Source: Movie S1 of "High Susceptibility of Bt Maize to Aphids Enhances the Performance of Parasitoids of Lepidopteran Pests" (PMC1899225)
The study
The authors compare transgenic Bt maize lines, which make the insecticidal protein Cry1Ab, with their near-isogenic lines. They measure how the corn leaf aphid Rhopalosiphum maidis performs on them, and the survival and parasitism of Cotesia marginiventris, a small parasitic wasp that attacks caterpillars. Aphids feed on phloem sap and excrete a sugary liquid, honeydew.

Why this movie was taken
It is a supporting illustration of the behaviour of the adult wasp among aphids, not a measured experiment. It is a single-panel, magnified colour view of a wasp on a leaf carrying many aphids, against a dark background. There are no fluorescent markers. The aphids are presumably R. maidis and the leaf maize, but the caption does not say so; the plant line, Bt or not, and the sex of the wasp are not stated. No clock or scale bar is seen in the first and last frames, and the playback speed is not given. The words "The End" in the last frame are an added title.

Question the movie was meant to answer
What does the adult wasp do on an aphid-infested leaf, and how does it interact with the aphids, their honeydew and the leaf surface?

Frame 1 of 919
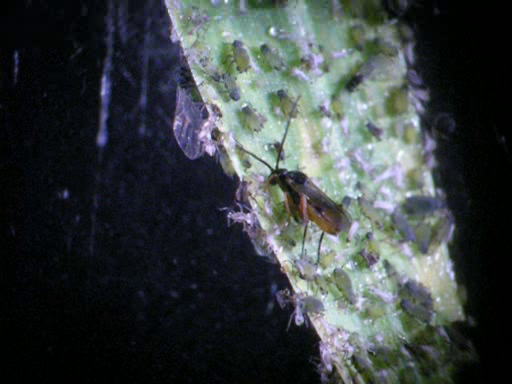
A dense aphid colony is living on this leaf, presumably *R. maidis* on maize, and it links the plant's sap to an insect that does not eat plants. Aphids thread their stylets into the phloem, where pressurised sap is rich in sugar but poor in amino acids, so they process large volumes and excrete the surplus sugar as honeydew. *Cotesia marginiventris* lays its eggs in young caterpillars, so these aphids are not hosts for its larvae. The adult wasp, however, needs sugar to fuel walking, flight and survival, and honeydew could supply it where nectar is scarce. The movie asks whether the wasp treats the colony as food, searches it, or ignores it.

At this moment the wasp stands among the aphids near the leaf margin, wings folded over its abdomen and both antennae extended ahead, a posture that would let it sample odours and surface chemicals. Aphids of several sizes sit around it, which suggests a reproducing colony, and the pale, empty-looking skins between them are probably moults left by growing nymphs. A veined, transparent wing at the margin probably belongs to a winged adult. Small glistening spots may be honeydew, although wet-looking cuticle would shine similarly. A single frame cannot show whether the wasp is feeding.

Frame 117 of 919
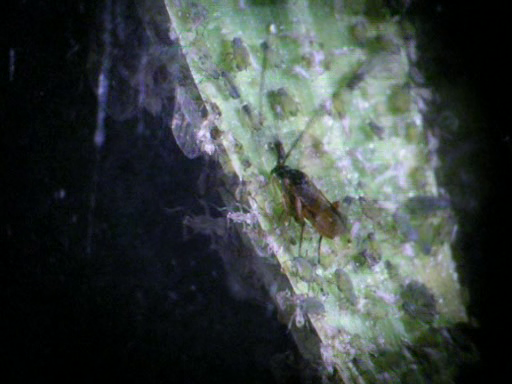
The wasp holds its station in the colony and samples it with its antennae instead of walking through it. Its middle and hind legs stay planted while one antenna reaches and arches down toward the leaf margin, and a foreleg shifts position close to the mouth. Near the end both antennae sweep together away from the margin, so the wasp tests the other side of its path without stepping. In parasitic wasps the antennae carry smell, touch and often taste receptors, so these movements could be bringing in honeydew or aphid cues, though contact with a droplet is not resolved. The authors' title calls this honeydew feeding, but I cannot see the mouthparts working at a deposit here, and the foreleg movement could be grooming.

The neighbouring aphids also stay in place, with no visible scattering or dropping. That fits insects anchored by stylets in the phloem and not alarmed by this visitor, and it keeps the sugar source stationary beside the wasp.

The current frame blends two shots, so the doubled margin is not a movement, but the antennal sweep belongs to the wasp itself, because it begins before the second shot shows.

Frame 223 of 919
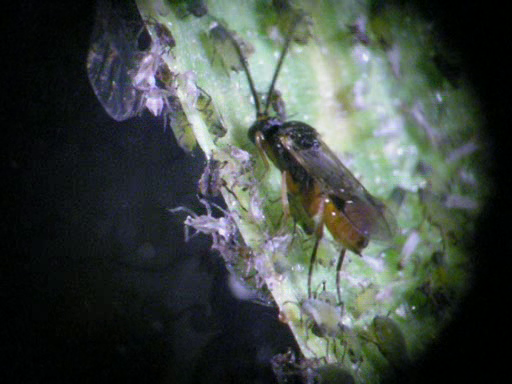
The wasp lowers its head near the leaf margin and works there from one spot. Early in this closer shot the near foreleg lifts from the leaf, swings forward across the face and is set down again, a quick pass that fits a grooming wipe or clearing something from the mouthparts. Afterwards the head and antennae do most of the moving. One antenna arches toward the colony at the leaf margin and then straightens, until both point forward, and the head changes its tilt. By the end the abdomen has drawn slightly forward, a small change of posture over planted hind feet rather than a step. Flexible antennae let an insect test several nearby surfaces without walking, probably for odours or sugary residue.

The mouthparts are still not seen at a droplet, so the foreleg pass may follow feeding or simply be cleaning.

The wasp does not curl its abdomen under to sting, although a green aphid seems to sit beneath or beside its body. That fits a caterpillar parasitoid tolerating aphids as non-hosts. The aphids near its hind feet hold their places, so the visitor still provokes no visible escape.

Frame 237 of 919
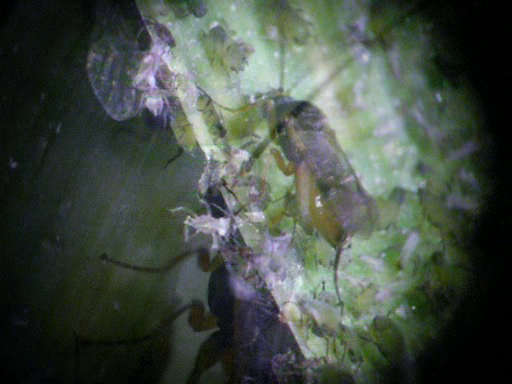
The wasp now shifts from sampling on the spot to moving, probably starting a step. Its antennae first sweep and spread ahead. Then its head and thorax push forward, the body swings more nearly in line with the leaf margin, and one hind leg leaves its old foothold while the other foot stays planted. A foreleg lifts across the face and then reaches out toward the margin, near an aphid there, which could be reaching for a foothold or probing. The move brings the head up beside a small bright bead on the leaf that had lain just in front of it. Antennal sampling before a move would fit a forager checking patches for residue, but the bead may be only a glint and no mouthpart contact is visible, so the reason is a guess.

The green aphid beside the wasp's body stays in place and shows more clearly as the wasp shifts, supporting the earlier reading that it was there. Neither it nor the margin aphids withdraw.

The large dark body and jointed legs emerging beyond the margin belong to a closer shot fading in, not to a second wasp arriving.

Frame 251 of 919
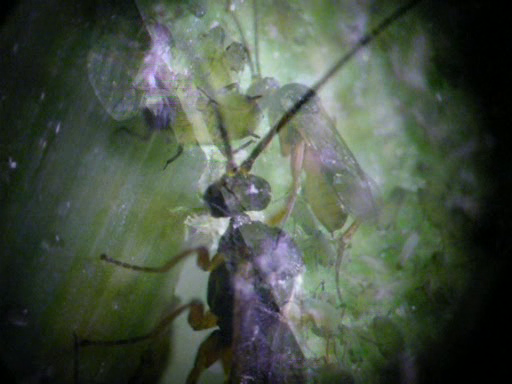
The wasp in the outgoing shot completes its step and brings its face over a small bright bead on the leaf, the closest it has come to a possible honeydew deposit. A leg that was folded beside the body straightens and trails backward, as a leg does when it pushes the body ahead, while one hind foot still holds its place. The head then turns back toward the leaf margin and settles where the bead had been showing just ahead of it. It holds there as the shot fades, with the antennae drawn close together and pointing ahead and the foreleg still reaching to the margin. A step, a turn and then stillness over the spot would fit feeding or tasting. However, the head covers the bead, which might be only a glint from a nearby skin or small aphid, so uptake is not shown. The plump aphid that seems to lie before this wasp belongs to the incoming shot, so it is not being approached.

In the closer shot fading in, a wasp seen from above stands with its legs braced wide and its antennae held in a steady V, a stance that would let it sample air and surface on both sides. The leaf's parallel veins become visible, as expected for maize. Whether this is the same individual is not shown.

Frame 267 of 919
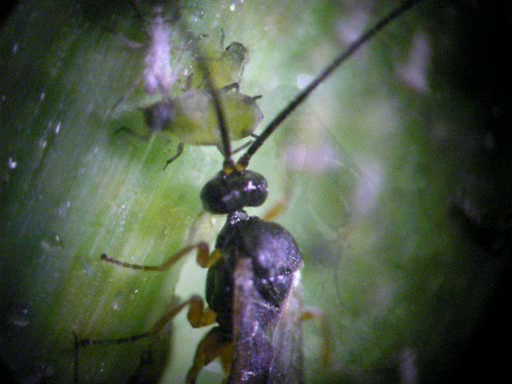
The wasp in the closer shot stands still on its legs while working at something near its mouth. Its side legs stay planted and its antennae hold their V, but a thin, pale appendage extends beside the head and then draws back in, while the head shifts slightly toward that side. This is probably a foreleg or a mouthpart palp. Foreleg grooming, tasting the leaf or feeding on residue would all fit; the head hides the mouthparts from above, so honeydew uptake remains unproven. A pale, translucent body shows at the leaf margin just beside the head, so the mouth may be working on that body and not on bare leaf.

A plump green aphid rests just ahead, with one antenna crossing over it. Short dark tubes near its rear are probably cornicles, which can release alarm pheromone in aphids, yet it holds its place, as a smaller one beside it does. The wasp makes no sting posture.

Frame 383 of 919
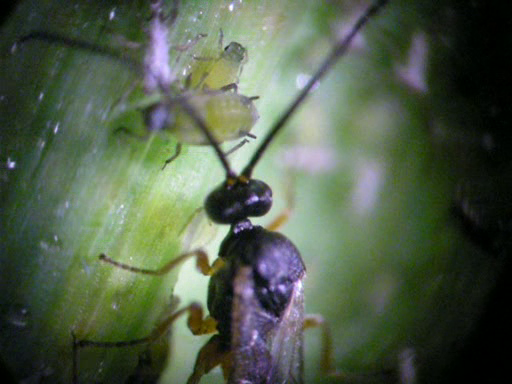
The wasp stays in one spot and works its mouthparts rhythmically, so it is probably tasting or feeding there. The slender appendage seen earlier swings out from beneath the head and back about once every 12 frames, eight times in a row, before the beat becomes less regular late in the interval. The side legs stay planted throughout. Its thinness and origin at the mouth now favour a maxillary palp over a foreleg, and a second, shorter palp tip dips beside it. Both pass over the pale, translucent body at the leaf margin, which could be part of an aphid, a moult or coated residue. In insects, palps carry touch and taste receptors and often move during feeding, so a wasp lapping a thin honeydew film would look like this. The head still hides the mouthparts, however, and no droplet is seen shrinking.

Late in the interval the posture changes: the head and thorax draw back slightly over the same footholds, and one antenna swings outward across the front half of the nearby aphid. This may mark a pause in mouth work and renewed sampling. Antennal contact is unclear because the antenna lies out of focus. The aphid neither walks away nor visibly releases a cornicle droplet, and the wasp makes no sting attempt.

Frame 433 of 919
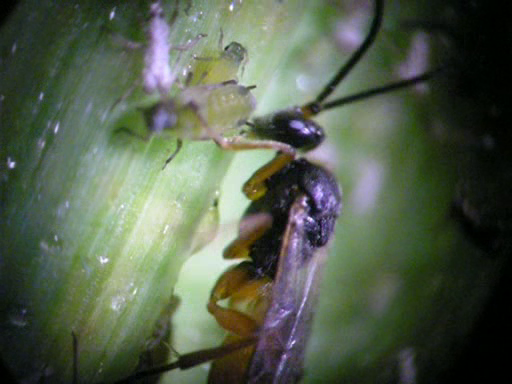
The wasp breaks off its mouth work and goes to the nearby aphid, putting its mouthparts beside the aphid's rear end. At first it stays on its footholds, the palp still swinging at its mouth. Then both antennae bend and sweep over to the side away from the aphid, a foreleg lifts, and the head turns until the mouth points at the aphid. The wasp quickly lunges forward, that foreleg reaching across the aphid while a middle leg swings in mid-step, and its mouth comes to rest next to a cornicle and hind leg.

Aphids excrete honeydew from the anus, at this end of the body, so the wasp may be seeking it at its source. Swinging the antennae aside would keep them clear of sticky liquid, or may simply follow from turning the head; that is a guess, and no droplet is visible. The foreleg could be touching the aphid or just seeking a foothold. The aphid's rear tilts slightly, perhaps nudged, but it does not walk off.

The wasp's departure shows that the pale, translucent body at the leaf margin ends in a dark tip, so the earlier mouth work may have been on an aphid, moult or residue. A glistening spot on it brightens as the head lifts and is gone once the wasp has moved off. Drinking would explain this, but so would a reflection from a smooth surface, and the mouth is not seen to reach it.

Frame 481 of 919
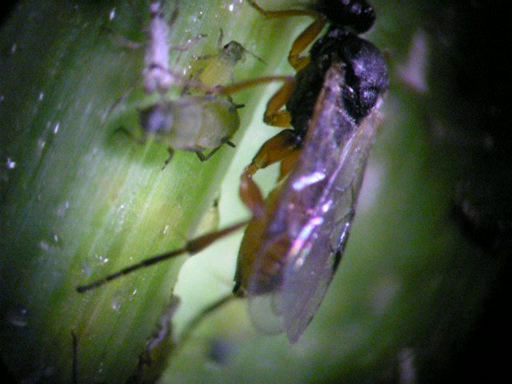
The wasp leaves the larger aphid after only a brief visit, inspects the smaller one beside it and then walks on, so any honeydew taken from the first aphid's rear must have been quick. A thin palp still points toward the larger aphid as the head pulls away, which fits a short taste or inspection. The wasp then moves its foreleg across the two aphids and stops with its head level with the smaller one, extending both palps toward it, but no contact or liquid is resolved. It moves forward in bursts after that, the foreleg, hind leg and middle leg swinging to new footholds and the middle foot landing across the two aphids. Its abdomen comes fully into view and stays straight back, with no sting attempt.

The larger aphid swings its rear end aside just as the foreleg crosses it, bringing its far hind leg into view while its head stays in place. It was probably nudged and regained its stance around stylets still anchored in the leaf, though a mild defensive movement would look similar. Its shift uncovers a small bright bead on the leaf, perhaps honeydew, and the wasp passes on without stopping at it. The aphid neither walks off nor visibly releases a cornicle droplet, and the smaller aphid stays too, so even being stepped over does not scatter them.

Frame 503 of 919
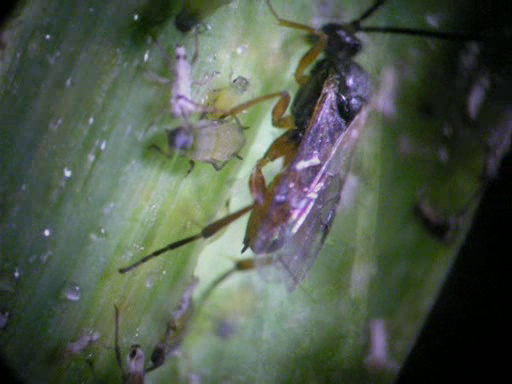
The wasp pauses astride the two aphids, with a small forward shift of its body as the only clear movement. Early in the interval its thorax and abdomen ease ahead while the middle foot stays between the aphids and the trailing hind foot stays planted; after that it holds still. The wider view shows its antennae spread ahead and out to the side, so it is probably sampling air or leaf before the next step, with no mouth contact visible.

The abdomen stays straight, and a short dark point at its tip could be the ovipositor sheath. If so, this is a female that could sting but is not treating the aphids as hosts. Both aphids keep their places under the leg, supporting stylet anchorage and low alarm.

The larger scene shows pale, legged skins, probably moults of a growing colony, and a rounded, clear bead on the leaf behind the wasp. This bead is another honeydew candidate, but water would look alike and the wasp does not approach it.

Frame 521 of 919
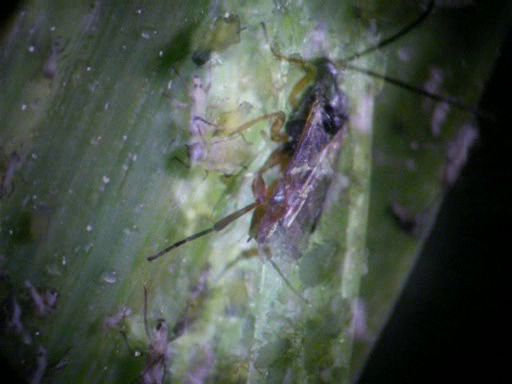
The wasp stays astride the two aphids and goes on sampling with its antennae while its legs bear its weight. Early in the interval one antenna swings back toward the leaf margin and then holds there, while the other stays directed ahead. Spreading the pair this way would widen the area tested for odours, probably before choosing where to step. The foreleg, middle foot and trailing hind foot keep their places, and the abdomen stays straight. With the head lifted into view and no mouth work seen, this looks like a pause between feeding or inspection bouts.

Both aphids remain under the outstretched leg, and another just ahead also stays put, so sustained contact or closeness still triggers no visible escape. The clear bead behind the wasp keeps its place and draws no turn, so it gives no evidence of uptake.

The crusted texture and dark green patches around the wasp come from a new shot fading in, not from spreading honeydew or arriving aphids.

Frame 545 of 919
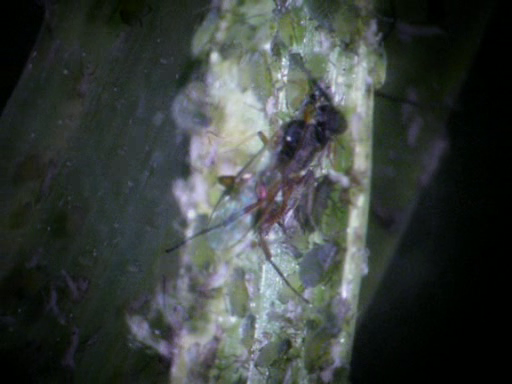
The wasp in the outgoing shot does not visibly move on or feed before it fades; its outstretched middle leg and trailing hind leg hold their footholds, so its pause astride the aphids never resolves into a meal or a sting.

The incoming shot reveals a much more crowded part of a colony. The dark green patches noted earlier are now clearly aphids, packed along a narrow strip of plant tissue among pale material that is probably moults. Such crowding would fit a rich phloem supply and rapid reproduction, and it would concentrate honeydew where a foraging wasp could find it. A rounded, translucent body at the edge could be a droplet, but an out-of-focus aphid or skin would look similar.

A dark insect with clear, iridescent wings, probably another view of a wasp, stands among these aphids with its head near the margin. The overlapping bodies hide its mouthparts and posture, and no aphid visibly retreats from it.

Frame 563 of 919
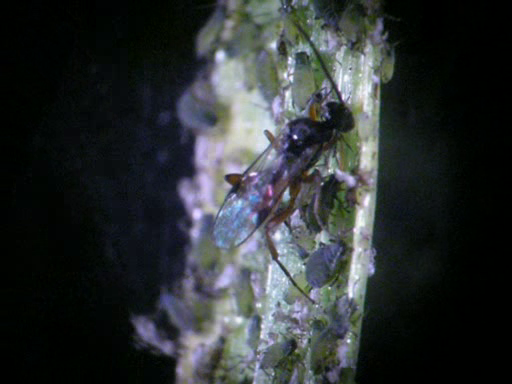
The wasp holds its ground on the crowded plant strip and works mainly with its front end. As the earlier view fades out, this one proves to be a dark wasp with orange legs, its clear wings folded over its abdomen and its hind foot braced among the aphids. One antenna shifts direction and ends reaching ahead over the colony, probably sampling odours or surface residue. A bent orange foreleg lies close to the head, so grooming, holding on or handling something near the mouth are all possible; the mouthparts stay unresolved and feeding is not shown.

The folded wings, stable stance and straight body give no sign of stinging or flight. The plump aphids beside and behind it also hold their places, as phloem-anchored, unalarmed insects would.

The rounded body at the strip's edge, which I had called a possible droplet, now looks more like an out-of-focus aphid.

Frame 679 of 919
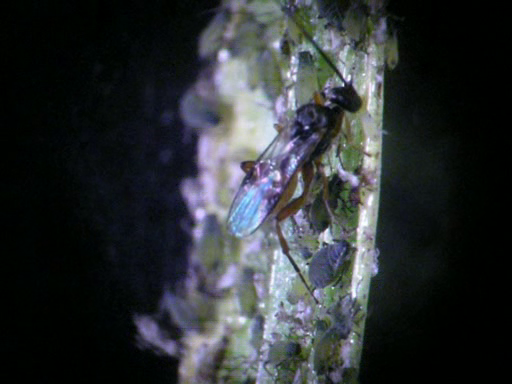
The wasp stays on its foothold and works with head, forelegs and antennae, then eases forward over planted feet. At first its face stays low beside the bent foreleg, with small dark parts between them that could be foreleg tips or mouthparts, so handling residue or grooming would both fit. The second antenna then swings out across the leaf margin and later curls at its end, while the first keeps pointing over the colony. This divided sampling resembles the earlier shots and would let the wasp test two areas without walking.

Late in the interval the head rises and turns, exposing the neck, and the thorax and abdomen shift ahead while the hind foot holds. The margin-side foreleg also changes position, so this may be a reach toward a new spot after work at the mouth. No liquid uptake is seen.

The abdomen stays straight under folded wings, and the aphids beside the legs keep their places, again suggesting neither attack nor alarm.

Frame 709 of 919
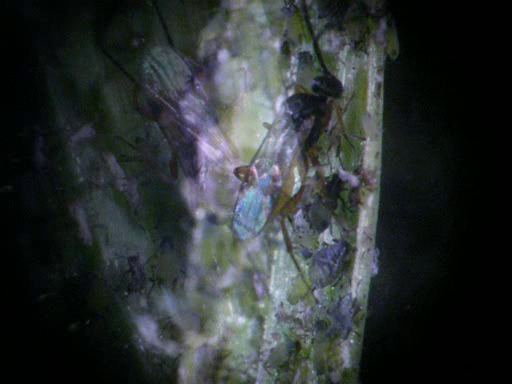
The wasp keeps testing the leaf margin with its antennae, then swings its front end away from it, probably redirecting its search. For most of the interval its body and hind foot hold still. The margin-side antenna comes in and out of view, at times arching over the edge, while the other keeps reaching along the colony. Then, fairly abruptly, the head and thorax turn inward, bringing the body closer to the leaf's long axis. The hind foot stays braced, so this is a pivot rather than a walk. It shows that the forward reach in the last interval did not lead to sustained mouth work at the margin.

As the head moves away, an orange foreleg still extends toward the margin, which favours support or a foothold over grooming now. No droplet uptake or sting is visible, and the plump aphid behind the wasp stays put.

The second winged insect belongs to another shot fading in, not to a newcomer joining this wasp.

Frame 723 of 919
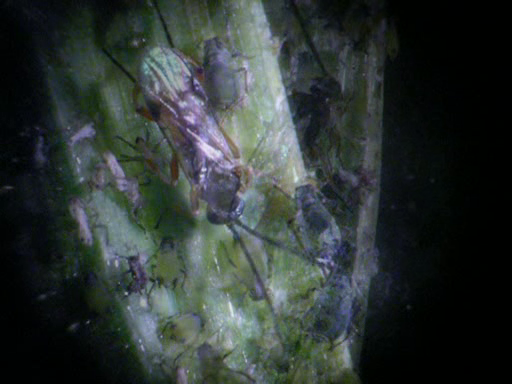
The wasp in the incoming shot stands in another aphid-bearing part of the leaf and samples ahead from planted legs, with no clear step as it comes into view. Its wings lie folded over the body, its orange legs brace it against the leaf, and both antennae reach forward in a narrow V, low over the surface and toward aphids ahead. This posture would let it compare odours or residue along its likely path. Its head is seen from above, so mouth contact with honeydew cannot be judged.

A plump aphid sits right beside its abdomen, and smaller aphids and pale, probable moults lie on its other side and ahead. None visibly withdraws, again suggesting that closeness alone does not alarm them. The wasp shows no sting posture.

The outgoing wasp holds its new heading as it fades, so its pivot leads to no visible meal. Whether the two wasps are the same individual is not shown.

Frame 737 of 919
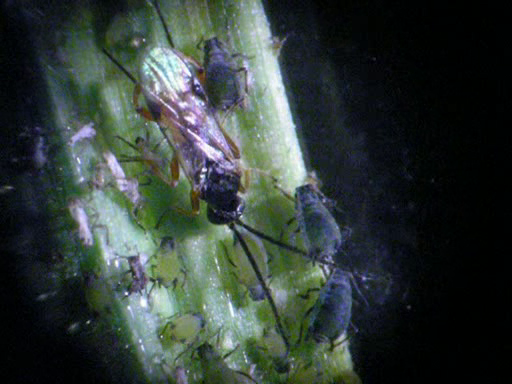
The wasp stays in place, braced on planted legs, and keeps both antennae over the aphids ahead, so this is continued sampling or rest with no visible step. As the earlier view fades, one antenna can be followed along the leaf past a pale green aphid, and the other across the gap between two larger dark aphids at the margin. Held this way, they could detect odour or residue from several aphids at once, but they may be above the bodies and not touching them.

The larger dark aphids and smaller pale ones sit close together, probably adults and nymphs, with pale moults beside them, which supports a reproducing colony. None walks away, even beside the wasp's abdomen or under its antennae.

The wings stay folded and no sting is seen. The head, seen from above, still hides the mouthparts, so feeding cannot be judged. A rounded, glistening body behind the wasp could be honeydew or an out-of-focus aphid, and the wasp does not turn to it.

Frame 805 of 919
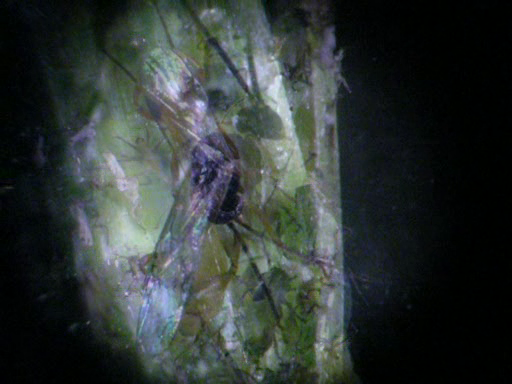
The wasp stays where it was and keeps sampling gently, because its antennae are not at rest. Its legs remain planted, but the antennae sway back and forth over the aphids ahead through a few degrees, irregularly and in small reversals, while the head barely moves and the aphids do not move at all. These sways are too small to be a search of new ground, yet they would keep fresh air passing over the odour receptors; an idle tremor would look the same. There is no step, sting or visible meal.

The aphids keep their places, even beside the wasp's abdomen and under its antenna. A small bright spot at the rear of one of the large margin aphids, close to the antenna, is present from the start and brightens and dims, probably as the antenna moves across it. That favours a glint or a resting drop over honeydew being released now, and the wasp does not turn toward it.

The body merging with this wasp is a closer shot fading in, not contact between two insects. There, a wasp with folded wings and an amber leg or abdomen points along another crowded leaf strip, and its mouthparts cannot yet be judged.

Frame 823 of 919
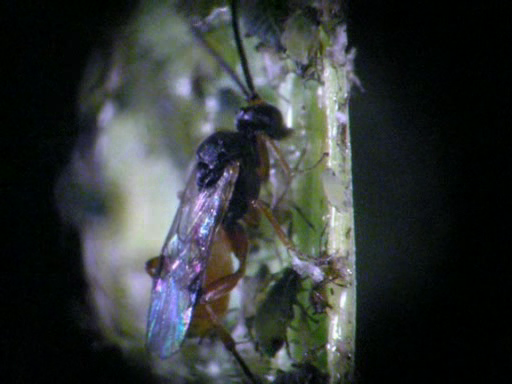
The wasp stays on its footholds and samples with its antennae, with its head raised and no meal under way. As the earlier shot fades, one antenna swings outward over the leaf and then returns toward the other, which keeps pointing ahead along the leaf. The sweep is brief and the body does not follow it, so it probably tests odours and is not the start of a step.

The side view shows the mouth region facing the leaf margin but apparently clear of any surface, so honeydew uptake is not occurring visibly here. A foreleg reaches toward the margin, and a middle foot rests beside pale material, probably a moult, which favours support over grooming.

The uncertain amber part is now clearly the abdomen, with orange legs beside it. It looks full, which could reflect a sugar-filled crop, eggs or simply its normal shape. It stays straight, without a sting posture, and the dark aphid beside the hind leg keeps its place.

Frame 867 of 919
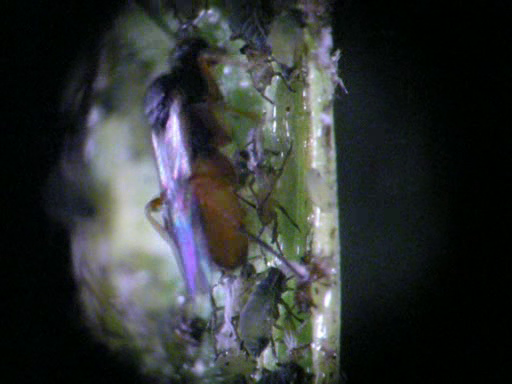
The wasp ends its pause and moves along the leaf in two bursts, with a possible taste of the surface between them. One antenna first swings wide over the leaf, and the wasp lifts the foreleg close beneath its head, then replants it farther ahead toward the margin as the body advances. It holds that stance for about 20 frames with its face low beside a shiny strip of leaf, and a thin, palp-like strand briefly shows between the mouth and the leaf. This would fit tasting residue, but no droplet is resolved and the foreleg partly hides the mouth. Next, the middle leg leaves its pale foothold and swings forward, and the head and thorax surge ahead and turn inward from the margin. The trailing hind foot comes up to about the spot the middle foot had used, as if reusing a proven foothold among the crowded bodies.

The move exposes the amber abdomen, which stays straight without a sting posture. It also uncovers a thin, dark-legged body that does not react, probably a moult or dead aphid. The plump aphid by the hind leg stays put as the leg passes, again suggesting little alarm. The shiny strip is still there when the wasp moves off, so any uptake was small.

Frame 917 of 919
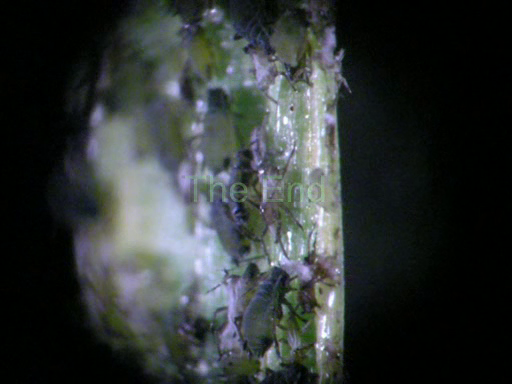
The wasp leaves this part of the colony at a steady, fast walk, too quick for a feeding stop. Its hind leg swings forward and plants near the old moult, the body slides ahead over it, and soon only the wing tips and a trailing leg remain before it is gone along the leaf. The abdomen stays straight throughout, with no sting attempt.

Its departure uncovers several plump aphids that it had been standing over, one with dark spots at the rear that are probably cornicles. None has visibly fled or released a droplet, as expected of phloem-anchored insects that are not alarmed. The thin, dark-legged body also stays put, supporting a moult or dead aphid. Shiny spots on the leaf remain where the wasp passed, so they were either not honeydew or at least not finished.

Overall, the movie shows antennal sampling, a bout of rhythmic palp movement, a stop with the face over a bright bead and a brief visit to an aphid's rear, which fits a wasp foraging for honeydew, but droplet uptake is never resolved.

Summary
Aphids tap sugar-rich phloem through anchored stylets and excrete the surplus as honeydew, a possible fuel for an adult wasp whose larvae develop in caterpillars, not aphids. The movie joins several shots, perhaps of different wasps, and its playback speed is unknown, so frame numbers serve as times. In frames 1–223 the wasp stands among aphids, samples with its antennae and passes a foreleg over its face; it then steps and settles its face over a bright bead (223–261). In a closer view it keeps its legs planted while a probable palp swings at its mouth about every 12 frames (267–365). By 433 it lunges to an aphid and puts its mouthparts beside the aphid's rear; it then extends its palps toward a second aphid (455–463), walks on, and pauses astride both (481–521). On a denser colony (545–709) it works near its mouth and pivots; elsewhere it stands with antennae gently swaying (723–805). In the last shot it pauses with its face beside a shiny strip (835–855), then walks away. The aphids mostly hold their places, and pale moults suggest that the colony is growing.

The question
The movie answers partly. The wasp's behaviour around aphids is clear: it walks and rests among them, samples with its antennae (1–223, 503–521, 679–805), steps across them (481) and shows no sting posture. The aphids do not visibly flee; one swings its rear aside as the wasp's foreleg crosses it (445–457) but stays put. Feeding is less certain. The best evidence is the rhythmic palp movement over a pale body at the leaf margin (267–365), the stop over a bead (243–261), the brief visit to an aphid's rear (433–441) and the pause beside a shiny strip (835–855), which fit honeydew foraging. However, the head hides the mouthparts and no droplet is seen shrinking. The wasp ignores a clear bead (503–521), and the composition of all these beads and shiny spots is unknown.

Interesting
1. The palp swings with a steady beat, eight times in a row, and loses that beat before the wasp leaves (267–411). This could be a licking rhythm that ends when the food does. The rhythm is clear; its link to feeding is a guess. Film wasps from below on dyed sugar of different thickness and on plain water, and compare the palp rate with the amount taken.

2. Aphids stay put even when a wasp steps over them (445–521). They may not recognise this wasp as an enemy, or withdrawing their stylets may cost too much. The lack of flight is fairly certain here, the cause is not. Compare their responses to this wasp, an aphid parasitoid and a probe of similar size, while recording stylet activity electrically.

3. The wasp swings both antennae to the far side as it brings its mouth to the aphid's rear (415–441). This could keep sensory surfaces out of sticky honeydew, or simply follow from turning the head. The swing is clear; its purpose is a guess, seen once. High-speed side views at sticky and non-sticky sugar droplets could test it.

